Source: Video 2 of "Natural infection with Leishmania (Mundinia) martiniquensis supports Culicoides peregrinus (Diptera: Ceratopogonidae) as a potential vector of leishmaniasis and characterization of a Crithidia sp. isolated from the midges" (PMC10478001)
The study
The authors light-trapped biting midges at two sites in Nakhon Si Thammarat province, southern Thailand, dissected females, and examined their guts for trypanosomatids (flagellated protozoan parasites, including Leishmania and insect-restricted genera) by microscopy, culture and DNA sequencing.

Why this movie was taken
It is part of the microscopic examination of freshly dissected guts. The whole gut of one wild-caught female Culicoides peregrinus (code KP10, from Khuan Phang, a mixed farm) was placed in PBS under a coverslip and viewed by light microscopy at 400x. The area filmed is in the hindgut. No stain or fluorescent marker is described for this preparation; the pink tone and the dark pointed bar are not explained. Single panel; no clock, frame interval or scale bar is given.

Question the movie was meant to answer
Are trypanosomatids visible in this part of the gut and, if so, where are they and do they move?

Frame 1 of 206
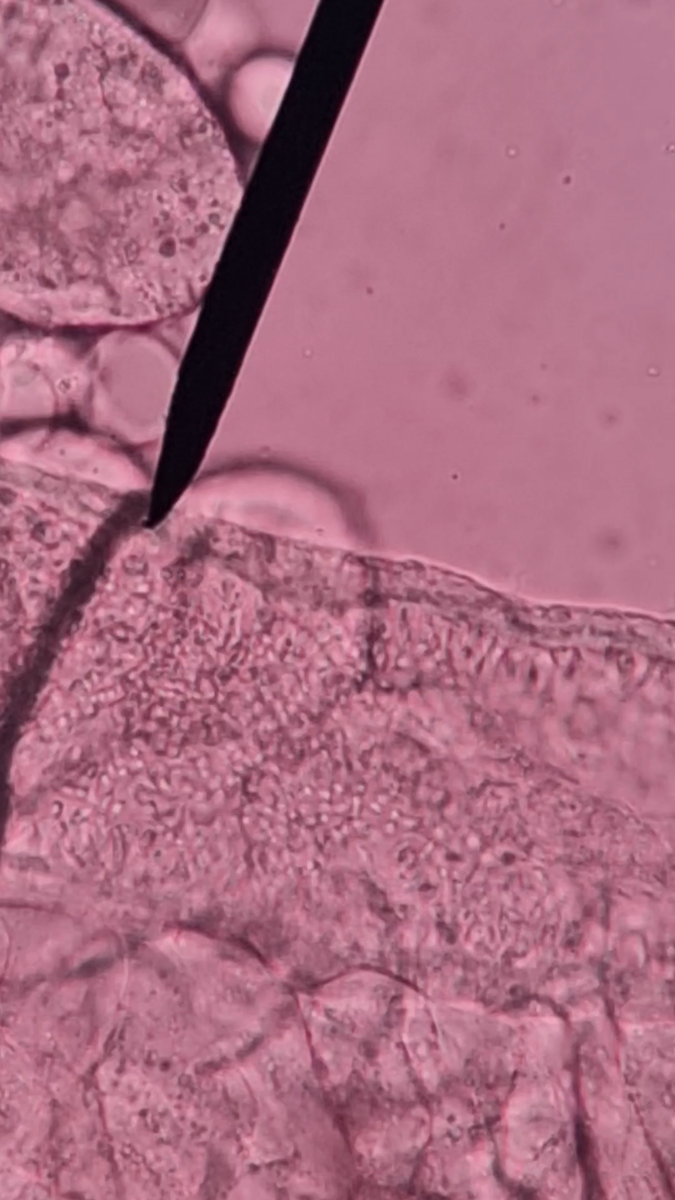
The hindgut of a biting midge is a tube of thin, cuticle-lined epithelium wrapped in muscle. It receives midgut residue and Malpighian tubule urine, recovers water and ions, and expels the rest. In other insects, trypanosomatids often settle here: flagellated forms swim in the lumen, while others anchor to the cuticle by a modified flagellum, which keeps them from being flushed out with the faeces. The preparation tests whether this wild female carries such parasites and whether they are alive and moving.

The gut is unstained as far as described, so refractive differences make its structure visible. A layered wall borders the clear PBS, and just inside it one stretch carries short, closely spaced, roughly parallel elements that could be attached cells or wall texture. Further inward, the gut is crowded with small, rounded to elongated bodies, densest near the tip of the dark bar, probably an eyepiece pointer. Their size and packing fit a heavy trypanosomatid infection, but bacteria, gut contents or epithelial granules could look similar. The large granular lobe and clear globules outside the wall are probably neighbouring tissue and released droplets. I cannot resolve flagella, and a single frame cannot show motility, so movement is the next evidence to seek.

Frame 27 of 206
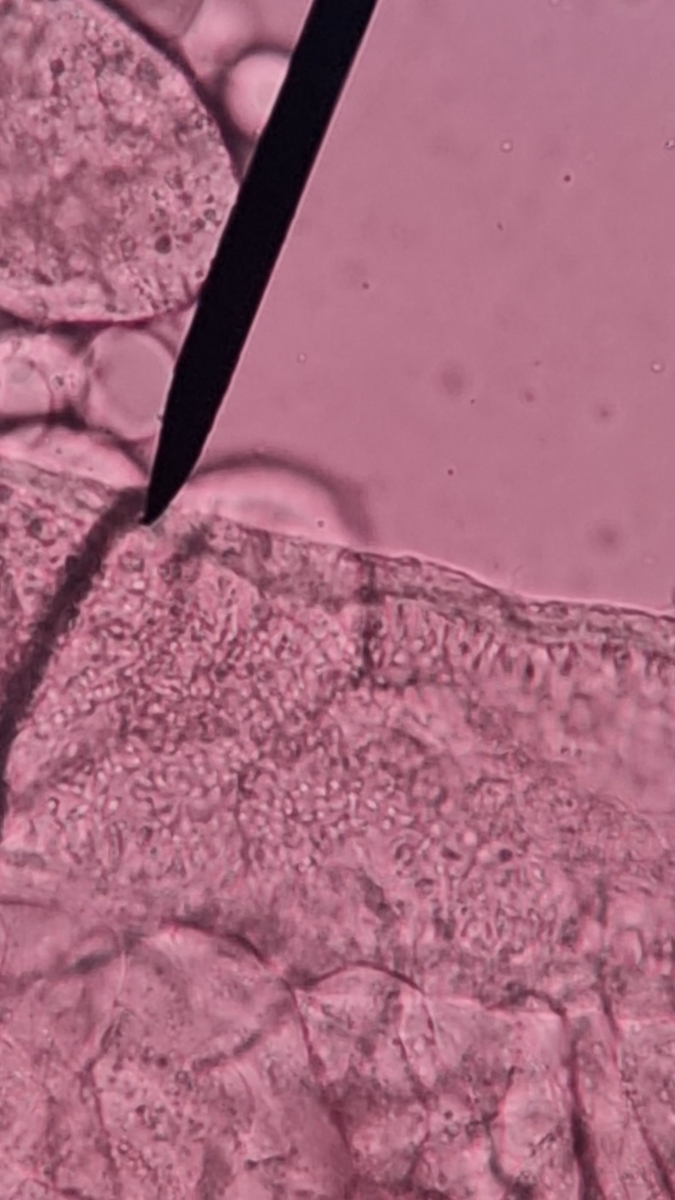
Some of the small bodies in the hindgut are already moving, although the gut itself is not. The wall shows no wave of contraction, and the slow displacement shared by gut, neighbouring lobe and pointer comes from the camera.

Against that steady background, a few pockets in the crowded mass keep changing: one in its densest part, inward from the pointer tip, one deeper, and one beside a rounded, translucent body. There, pale and dark bodies shift or change contrast from frame to frame, while most of the mass and the row of short elements hold still. At the edge of the mass, beside a slender dark strand and the clearer zone, a small dark body becomes distinct around frame 9. It changes between compact and elongated and shifts back and forth by about its own width.

Live flagellates wriggling in small fluid spaces would do this; jostling by Brownian motion is the alternative. The still majority are probably anchored or tightly packed, if they are cells.

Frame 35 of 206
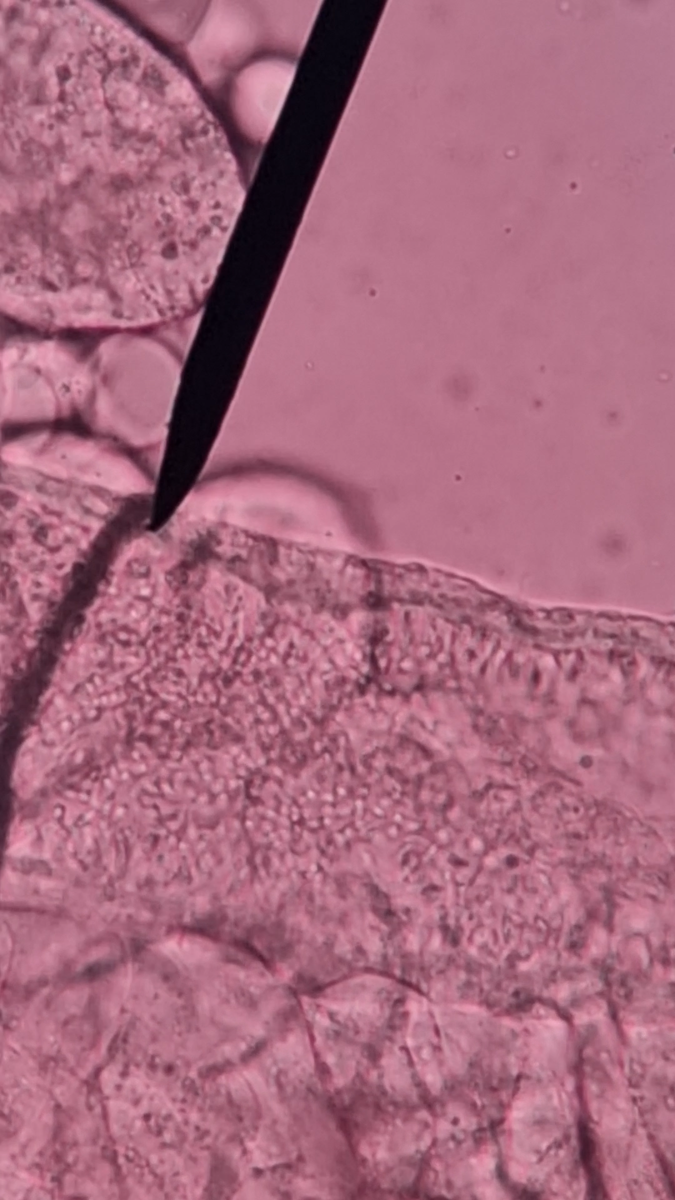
A small dark body at the edge of the clearer zone moves within the gut, which makes it the best candidate for a live flagellate so far. At the start it is compact with a bright rim; it shifts over the next two frames, blurs as if leaving focus, and is sharp and round by frame 35, nearly two of its own widths from where it was. A paler spot that it now covers was there before and stays put.

Free specks in the PBS are smaller, so Brownian motion should move them more, yet they typically shift only about a tenth of this body's width per frame. Self-propulsion therefore fits better than drift, though the body could be pushed by unseen neighbours, and I see no flagellum.

The pocket in the densest part of the mass also changes more strongly than before. The wall does not contract, and the short elements stay in their row, which fits either anchored parasites or fixed wall structure.

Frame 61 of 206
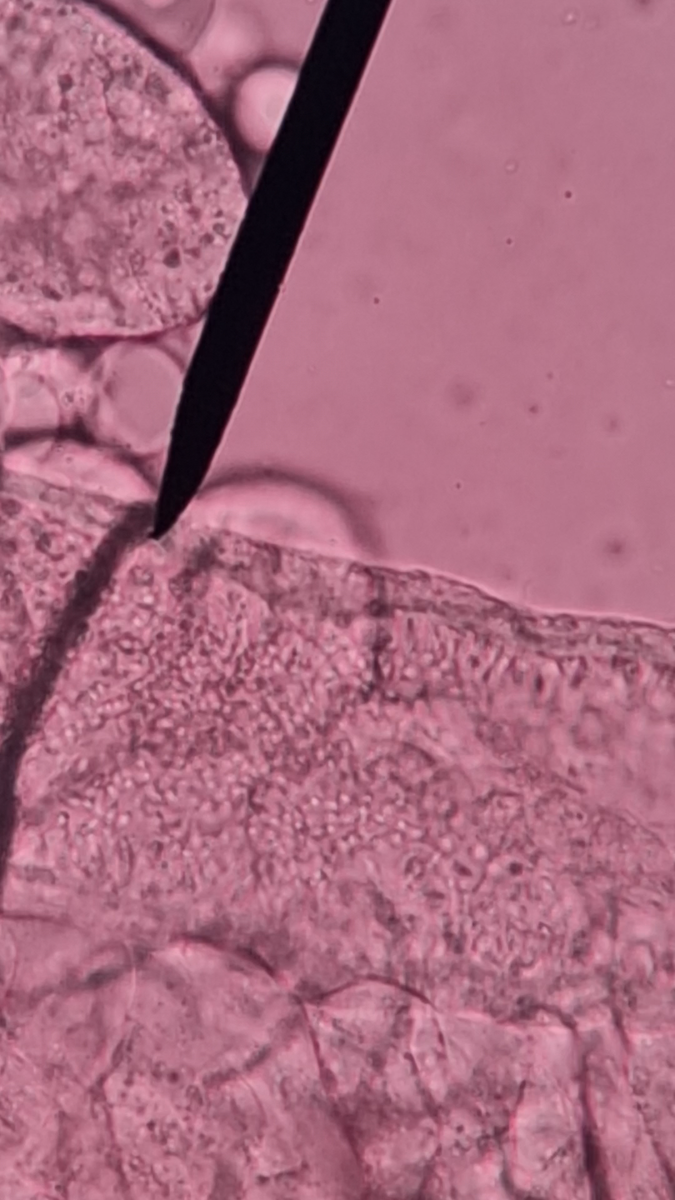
The dark body at the edge of the clearer zone keeps moving and changing shape, as a live flagellate turning in a small fluid space would. In one frame step it jumps by about its own width. It then blurs, reappears as a dark form farther along the edge of the mass, and from about frame 49 is again sharp beside the slender strand. There it is elongated and bent for a few frames, then compact, and at the end it lies about two body widths from its starting place. I lose it briefly, so its identity across those gaps is likely but not certain.

Its jumps are several times larger than those of the smaller free specks in the PBS, which makes Brownian motion an unlikely sole cause. It does not escape into the clearer zone, so it is probably tethered or confined.

The dense pocket near the pointer also stays active, while the wall, the row of short elements and most bodies keep their places. A flagellum is still not resolved.

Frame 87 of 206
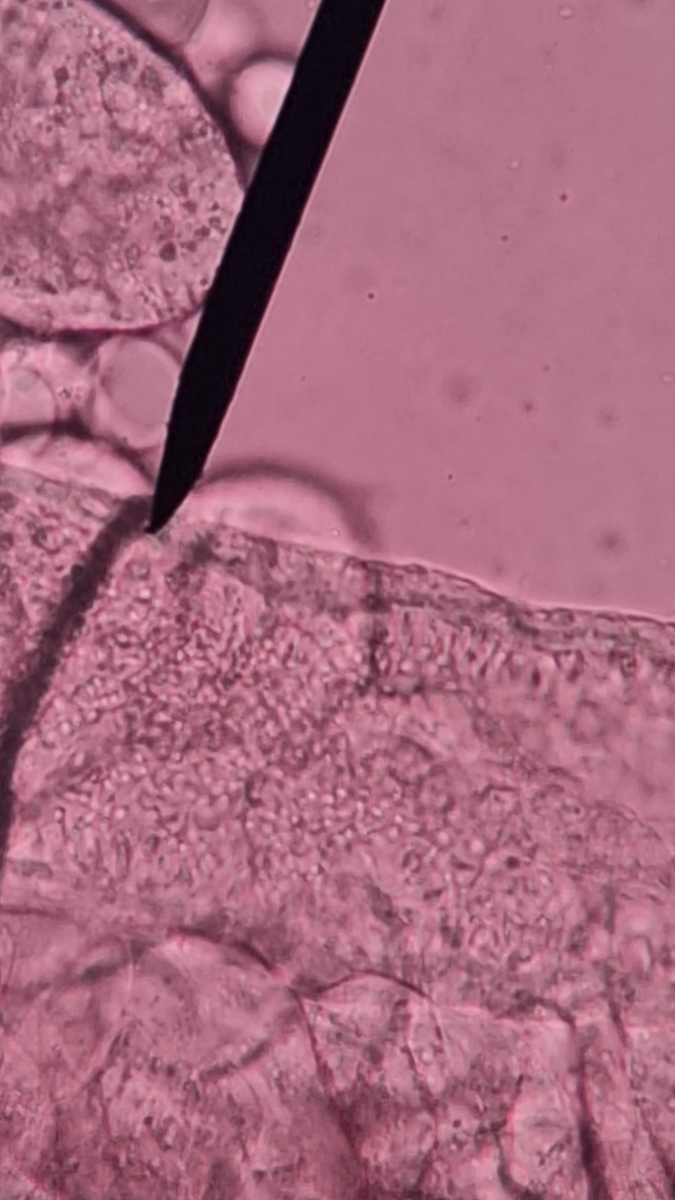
The dark body at the edge of the clearer zone continues to shift and reshape without leaving its pocket, which favours a tethered or confined live cell. It moves inward to the slender dark strand by frame 66, lies elongated along it, then keeps nearly one position for several frames before shifting again. Phases of rest and movement are expected of a flagellate beating intermittently and are harder to get from steady Brownian jostling, although snagging on the strand could also hold a passive body.

Other pockets change too: the body-filled space beside the rounded, translucent body and two places in the dense mass. Movement is therefore local, and nothing carries the contents along as flow would. The large dark granule and the row of short elements hold still.

The wall does not contract. Near the end the tissue beyond the far border begins to darken while its outlines stay fixed, which reads as uneven lighting.

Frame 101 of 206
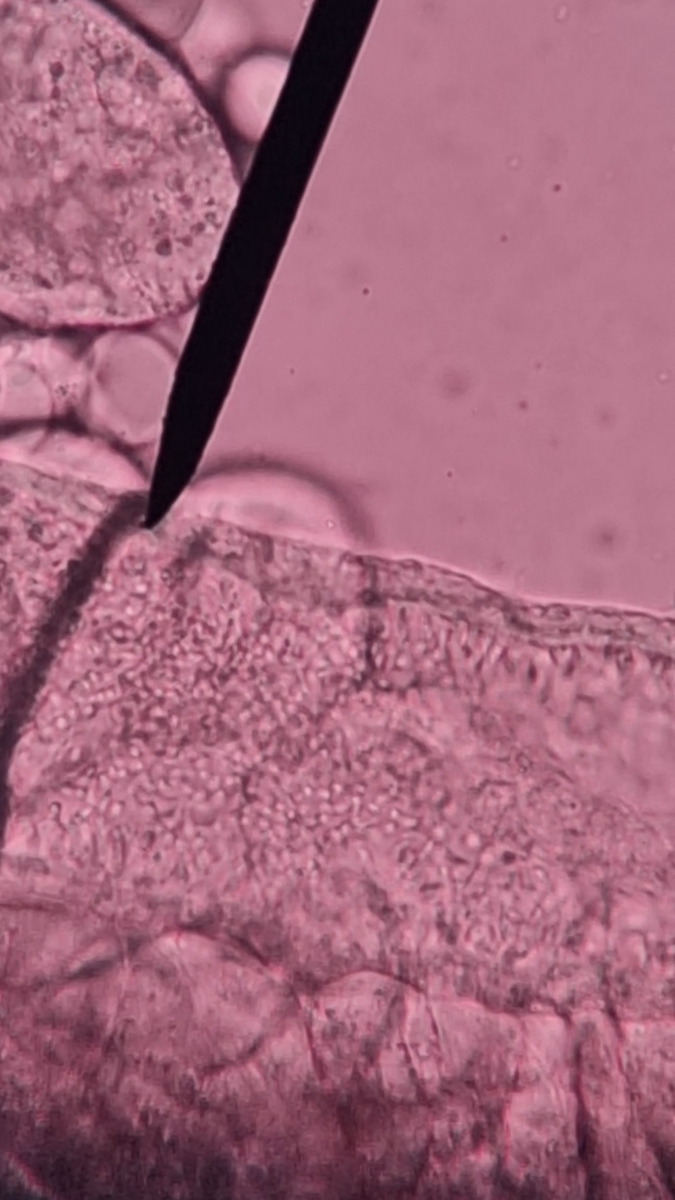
Small bodies inside the hindgut remain active in a few pockets. The busiest now lies in the dense mass partway between the pointer tip and the far border, where pale and dark bodies exchange places or turn through focus, and a neighbouring pocket deeper in changes almost every frame. This deeper change is about as large over one frame as over several, which suggests a body moving to and fro about a fixed point. An anchored flagellate wriggling in place would do that, although a passive body held on a tether could look similar.

The dark body at the edge of the clearer zone moves away from the slender strand by frame 90, then shifts only slowly. Most other bodies, the large dark granule and the row of short elements stay put, so there is no flow or squeezing of the contents.

The wall and scalloped border keep their outlines. The shadow spreading beyond that border accompanies a shift of the whole field, so it is lighting.

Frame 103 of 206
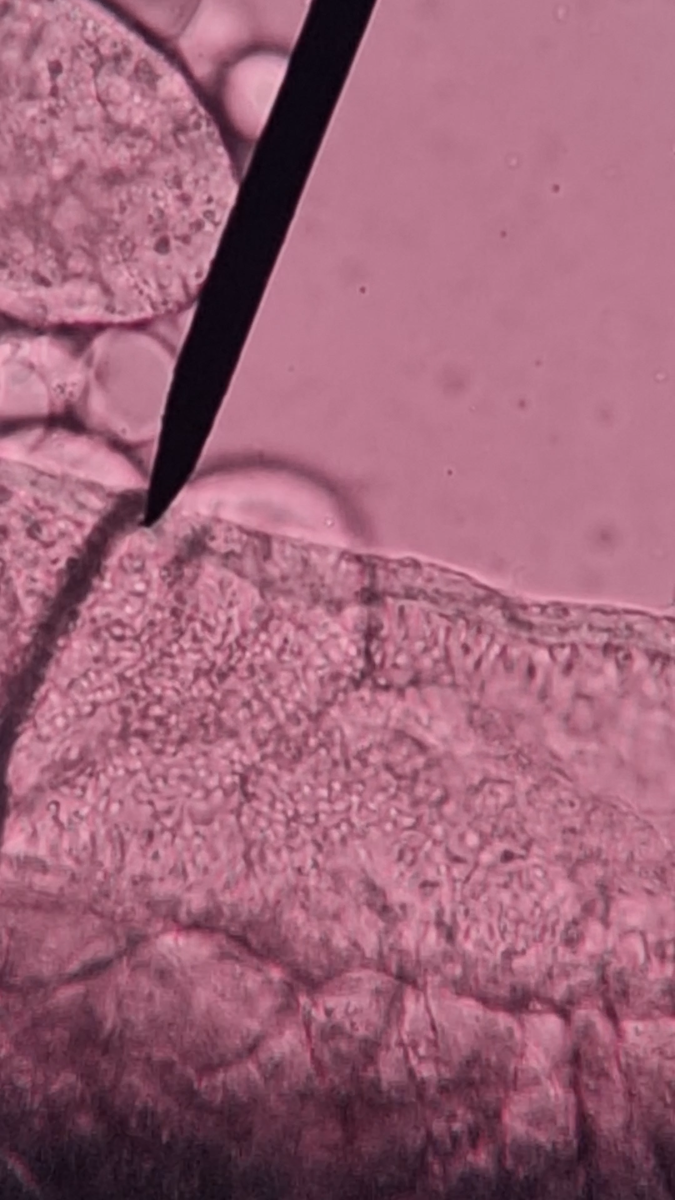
Even over two frame steps, a few bodies in the crowded mass change visibly. In the pocket midway between the pointer tip and the far border, a compact dark body comes into view, and just deeper, a pale body and the dark gap beside it alter their shapes. The surrounding bodies stay sharp and in place, so a general focus change does not explain this; local wriggling or turning does, although one body drifting through focus would look the same.

Near the far border many elongated bodies stand roughly side by side, and a small hooked one keeps its place. If these are trypanosomatids, that would suit a layer anchored to a surface, as known from other insect hindguts; striated epithelium could give the same pattern. A still, anchored layer and a few mobile cells can coexist in one infection.

The gut wall does not contract, and the deepening shadow leaves the folds' outlines unchanged, so it reports lighting and not a tissue response.

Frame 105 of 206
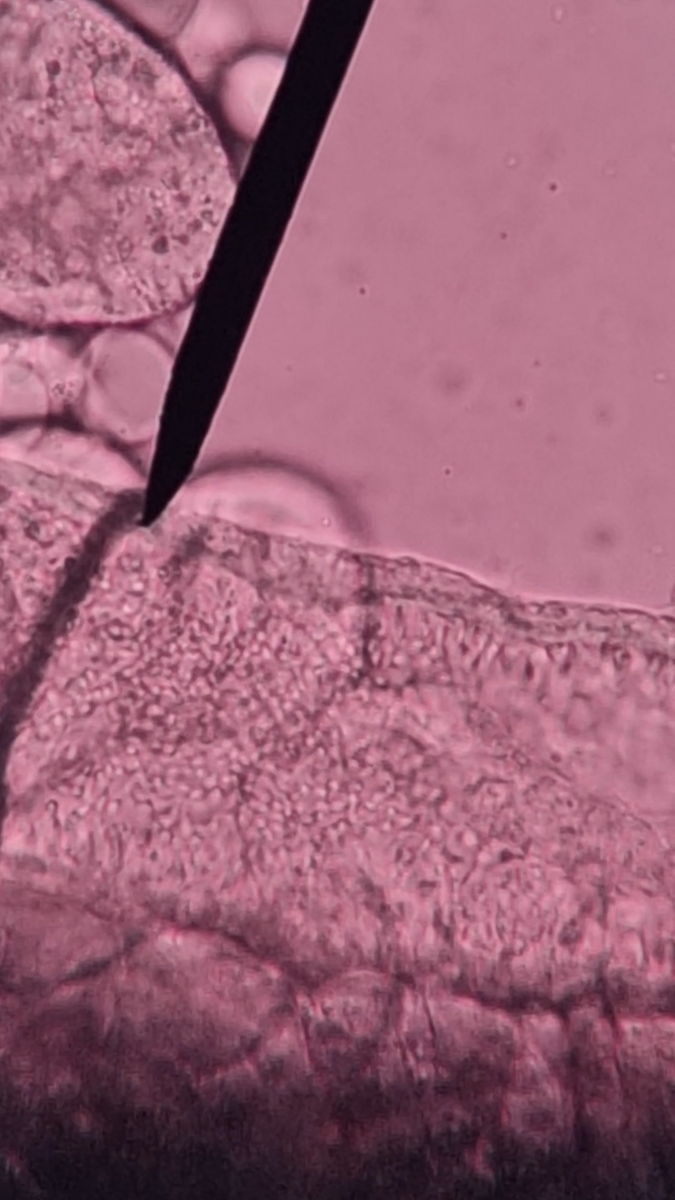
The dense pocket inward from the pointer rearranges over these two frame steps: a dark patch between the pale bodies present at frame 104 has broken up at 105, while the neighbours hold their places. The deeper pocket also keeps changing, and the dark body at the edge of the clearer zone shifts slightly and becomes more compact. Several bodies at separate sites are therefore moving independently, as live cells would, and neither flow nor a camera shift would pick them out singly.

Next to the large dark granule, many short, slender bodies crowd into a rounded patch that shows only the flicker of still tissue. This could be a cluster held by attachment or crowding, since flagellates of this family form rosettes and packed layers, or an epithelial cell with granular contents. If it is a cluster of parasites, it is quieter than the pockets.

The wall and far folds keep their outlines while the shadow deepens, so the gut muscle is not visibly squeezing this stretch.

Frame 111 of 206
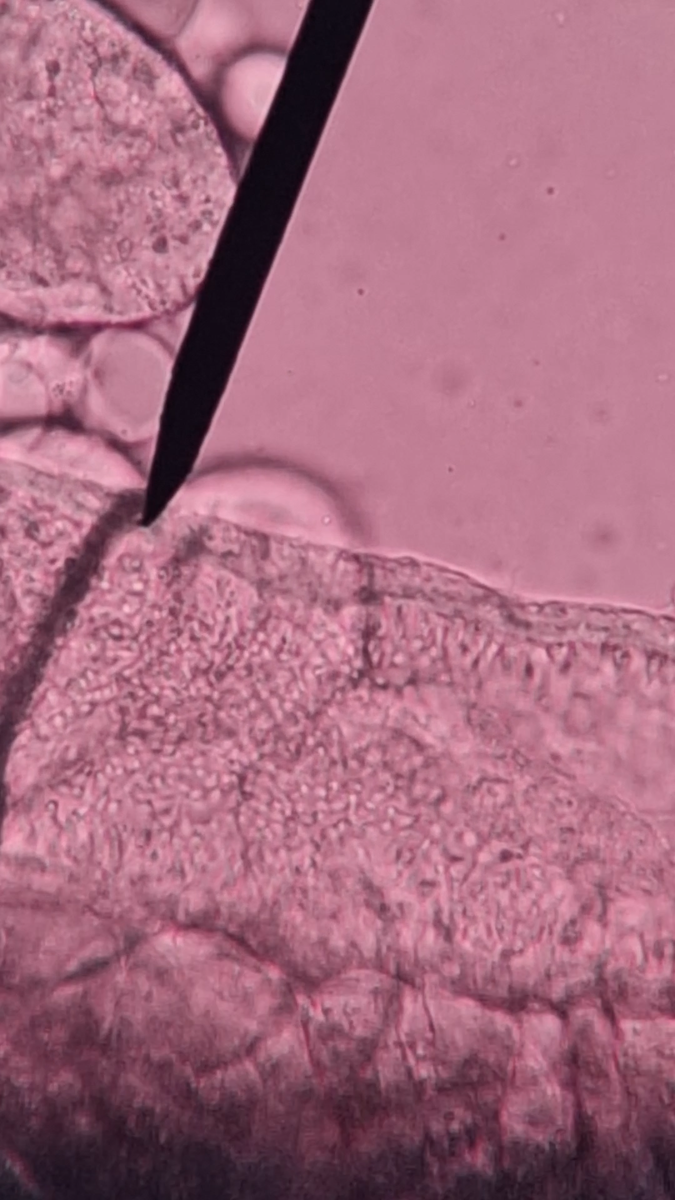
In the dense pocket inward from the pointer, a pale, slender, slightly curved body becomes distinct by frames 110 to 111 where a broader, blurred form had been. A flagellate turning edge-on would produce this, and so could another body sliding across it. The deeper pocket keeps changing from frame to frame, while the dark body at the edge of the clearer zone rests in one place. Movement thus comes and goes separately at different sites, which argues for independent cells and against flow.

The free specks in the PBS offer a comparison: they shift only slightly and not all in the same direction, as Brownian particles do.

The rounded patch of slender bodies beside the large dark granule keeps its outline, with no more flicker than still tissue; bodies held by attachment or a granular epithelial cell both fit. The far folds keep their outlines as the shadow first holds and then recedes, so the gut muscle is not visibly contracting.

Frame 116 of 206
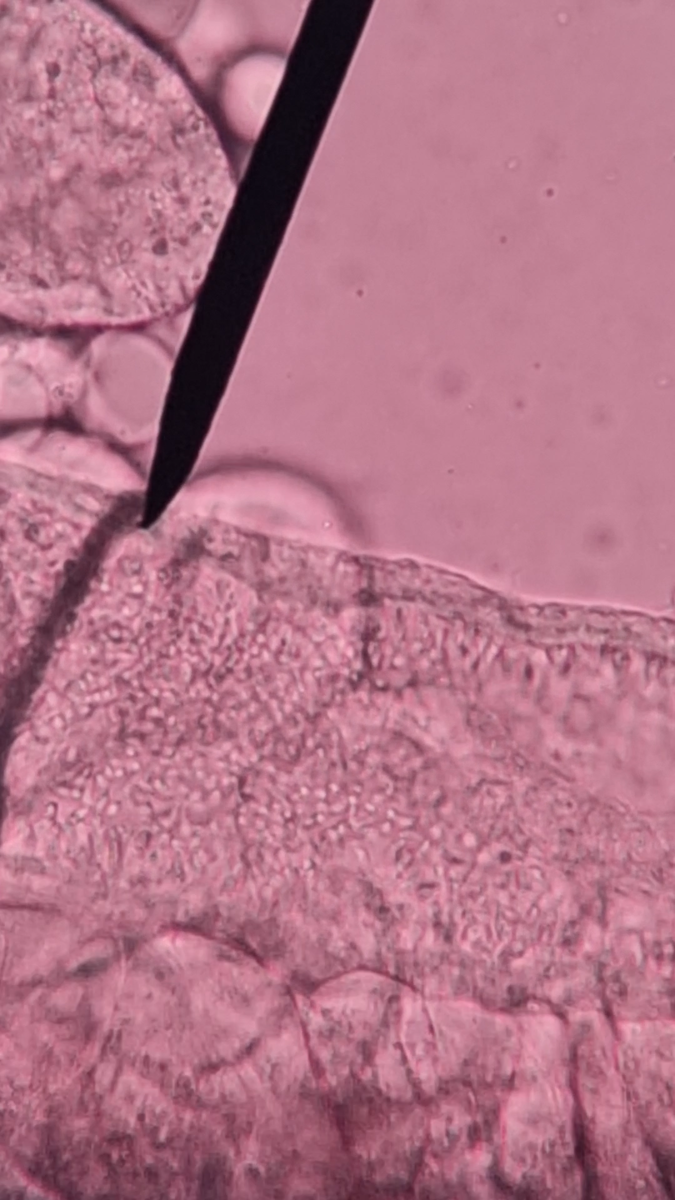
The moving bodies stay local and are quieter over this interval. In the dense pocket, the slender pale body widens to an oval by the end, as it would if it turned its broad side or came into focus. The deeper pocket still changes in most frames, and the dark body at the edge of the clearer zone shifts by less than half its width. Bodies between these sites hold still, so activity is confined to a few places in the mass.

The tissue beyond the scalloped border brightens without changing outline, confirming that lighting caused the shadow. The newly visible tissue is divided into broad, rounded compartments many times larger than the bodies, probably large epithelial cells or folds of the gut wall, or a neighbouring piece of gut underneath. I see no comparable packing of small bodies within them, which fits parasites kept to the lumen or its lining but also a granular layer at another depth. The hooked and elongated bodies near the border keep their places.

